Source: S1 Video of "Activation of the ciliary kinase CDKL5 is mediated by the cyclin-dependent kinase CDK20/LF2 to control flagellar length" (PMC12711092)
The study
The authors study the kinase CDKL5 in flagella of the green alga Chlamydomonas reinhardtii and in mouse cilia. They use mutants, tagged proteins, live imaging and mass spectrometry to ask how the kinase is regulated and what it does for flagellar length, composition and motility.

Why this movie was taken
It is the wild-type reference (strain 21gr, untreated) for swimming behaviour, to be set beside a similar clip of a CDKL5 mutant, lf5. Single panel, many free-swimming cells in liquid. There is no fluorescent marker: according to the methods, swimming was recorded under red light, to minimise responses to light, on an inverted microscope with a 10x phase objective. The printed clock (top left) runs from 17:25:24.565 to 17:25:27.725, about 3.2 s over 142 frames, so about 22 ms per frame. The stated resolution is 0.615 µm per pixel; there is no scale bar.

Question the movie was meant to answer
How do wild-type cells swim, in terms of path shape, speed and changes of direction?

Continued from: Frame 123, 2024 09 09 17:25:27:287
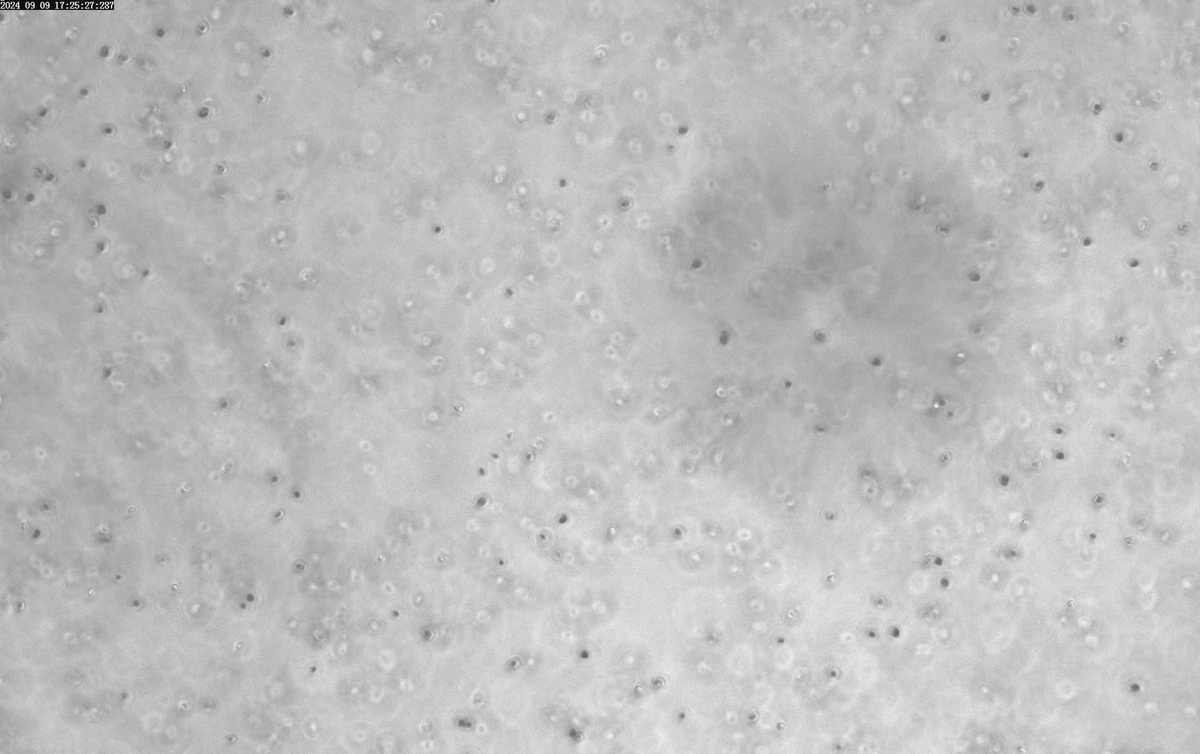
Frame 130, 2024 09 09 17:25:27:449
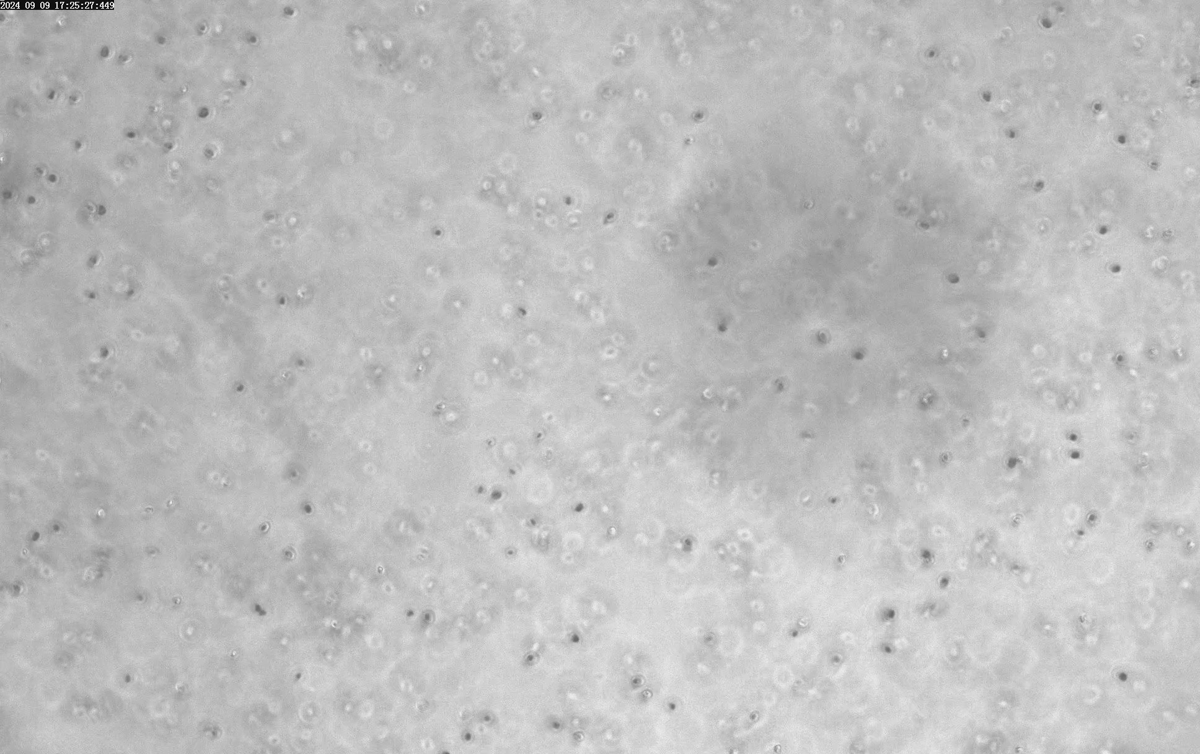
The wild-type cells keep up steady propulsion, while the stalled cell near the lower right of the shaded patch stays almost in place, now for about 0.7 s. It remains fairly sharp as its neighbour swims off at roughly 85 µm/s, opening the gap to over three body lengths. Its slow backward drift has nearly ended, so by itself the standstill no longer separates a long rest from attachment.

The pair right of the patch passes at about four body lengths, beyond combined flagellar reach, at 115-125 µm/s without stopping or turning sharply. Below the stalled cell, two others pass about two body lengths apart at 125-135 µm/s and separate undisturbed. Two more run nearly parallel at about 95 µm/s, narrowing their spacing from roughly 2.5 to under two body lengths, probably because their headings differ slightly.

The ringed cell at the patch centre still barely moves, as it has from the start. Swimming along the viewing axis would have carried it far out of focus by now, so it is probably immotile or beating without thrust.

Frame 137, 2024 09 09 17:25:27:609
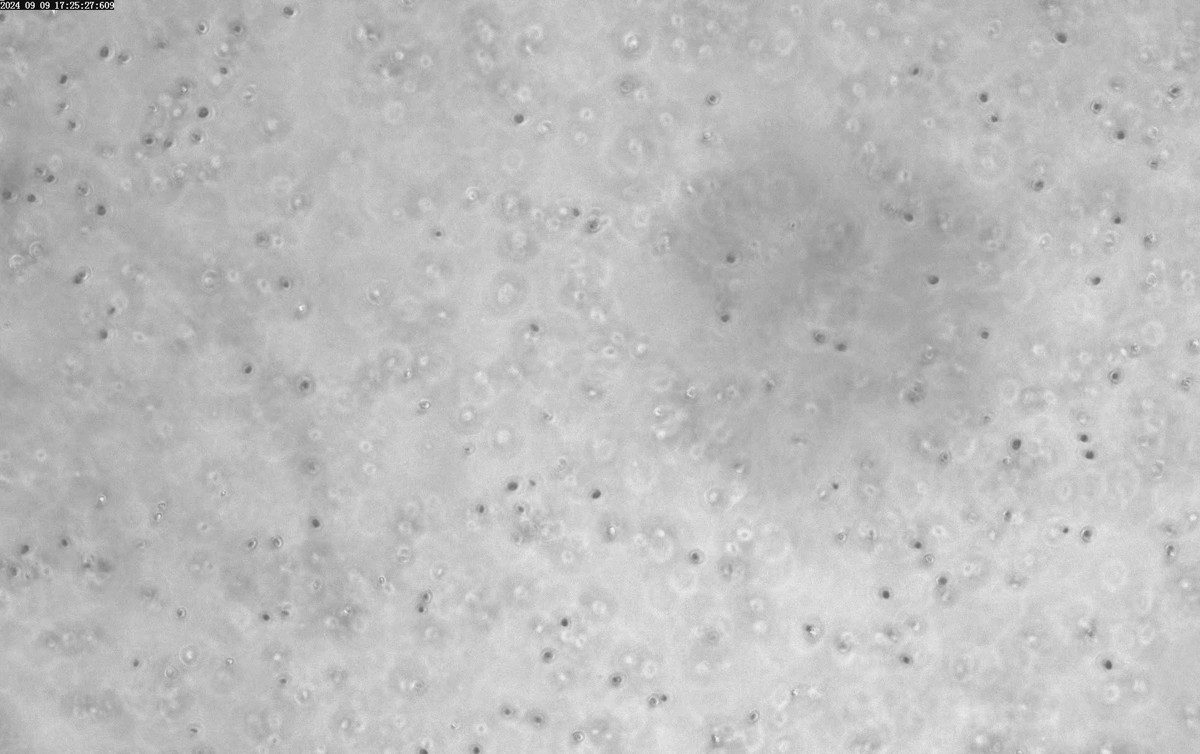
The wild-type cells keep steady propulsion, and the stalled cell near the lower right of the shaded patch still makes no headway, now for nearly 0.9 s. It is only slightly less sharp, while its former neighbour leaves at about 75-90 µm/s, now over four body lengths away. So long a standstill without a fast retreat fits a quiescent cell or an attached one, and the movie cannot decide between them; the early backward drift and the weak adhesion known in red light (PMC7759384) favour quiescence.

Below it, the two cells that passed earlier go on at roughly 125-130 µm/s each, opening from about 3.5 to seven body lengths with no delayed stop. The nearly parallel pair right of the patch stops converging: one cell makes about 90 µm/s and the other about 65-70, so the faster draws slightly ahead. Unequal drive at a similar heading argues against shared flow or locked beating.

Within the patch, a cell at about 115 µm/s closes from four to 2.5 body lengths on the motionless patch-centre cell; that outcome is open.

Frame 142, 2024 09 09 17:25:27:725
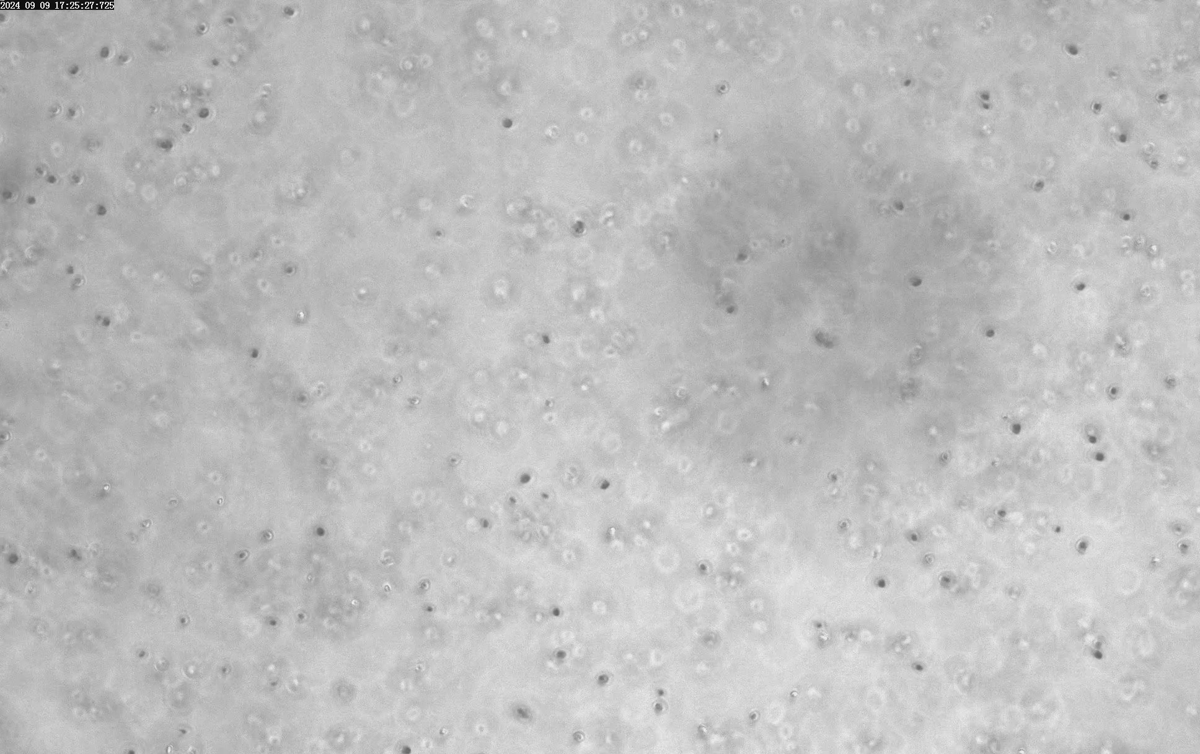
The wild-type cells are still swimming steadily as the clip ends. Two swimmers near the right side of the shaded patch each advance about 17 µm in 0.12 s (about 145 µm/s) in even steps, near the fast end of the range. Their dyneins probably drive a faster or stronger beat. The nearly parallel pair right of the patch now moves at 75-90 µm/s with spacing unchanged, so their earlier speed difference was short-lived.

Inside the patch, one swimmer (about 100-120 µm/s) reaches the motionless patch-centre cell and overlaps it without clearly slowing; contact, and what follows, remain unknown. The stalled cell has made no headway for about 1 s and now begins to lose focus, so it is probably shifting slowly in depth rather than held at a fixed plane.

Across 3.2 s, most followed cells travelled at roughly 55-130 µm/s along straight or gently waving paths, with no clear reversal. The waving is the helix: in most cells that stay in focus long enough, heading swings at about 1-2 cycles per second, the known roll rate (PMC7617974). Flagellar beat remains unresolved, so a comparison with lf5 must rest on tracks.

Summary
Each Chlamydomonas cell swims on its own, pulled forward by two flagella whose dyneins, from other work, drive about 50-60 breaststrokes per second. Without inertia a cell stops when the beat stops, so the steady travel from 24.565 to 27.725 s implies sustained beating, although flagella are unresolved. Most followed cells moved at roughly 55-130 µm/s, median about 100, in independent directions, as expected with weak light steering. Their paths run straight overall but wave from side to side at about 1-2 cycles per second, the flattened view of a helix. A minority stayed in place throughout, which rules out bulk flow as the cause of travel.

Most close encounters did not stop the cells. A left-central pair overlapped almost completely at 25.65 s and crossed. A head-on pair met at 26.988 s and parted by 27.134 s. One pair at lower left-centre met at about 26.29 s, travelled side by side nearly touching until 26.43 s, and left on changed headings. Another cell lost headway at about 26.72 s and stayed stalled to the end, with only a slow slip backward.

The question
The movie answers this largely for path shape and speed, partly for changes of direction. Path: nearly straight on average, with a helical swing at a median of about 1.6 cycles per second in 23 of 26 long in-focus tracks; the swings are usually 1-4 µm to each side and reach about 7 µm. This matches the 1-2 Hz body roll known from other work (PMC7617974). Speed: median about 100 µm/s over 199 moving tracks, the middle 80% at 55-127, all projected, so motion in depth lowers some values. Direction: I saw no clear reversal; swings of 45-65° within 0.2 s occur, mostly as part of the helix, plus one contact deflection and one stop. The clip is too short to set the rates of rare events. Beat frequency is unresolved. Nothing here shows how lf5 differs; that needs matched population tracks.

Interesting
1. Helix size differs between cells that roll at similar rates. A lower left-centre swimmer swings by 4-5 µm to each side about 1.4 times per second for 2.8 s, whereas others stay within about 1 µm. A slightly larger imbalance between the two flagella could widen the helix. Confident of the oscillation, unsure of its cause. Test: track in three dimensions while imaging both flagella, and compare with lf5, whose long flagella could change roll and radius.

2. One encounter redirected both cells (26.24-26.66 s). They stopped closing at less than a body length, moved together for about 0.15 s, then turned by roughly 55° and 100°, one slowing briefly. Flagellar contact or the cells' flow could do this without a calcium-triggered shock. Moderately sure of the deflection, since two bodies stayed visible throughout. Test: image flagella at high speed in a thin chamber, with varied external calcium.

3. A cell swimming at about 100 µm/s halted at 26.72 s and stayed stalled for 1 s, slipping back less than one body length. A quiescent stop is likelier than adhesion: red light strongly weakens flagellar adhesion (PMC7759384), the cell drifted, and its focus differed from that of a fixed neighbour. Sure of the stall, moderately sure of the cause. Test: view the flagella during stalls, on coated and uncoated glass, under red and blue light.

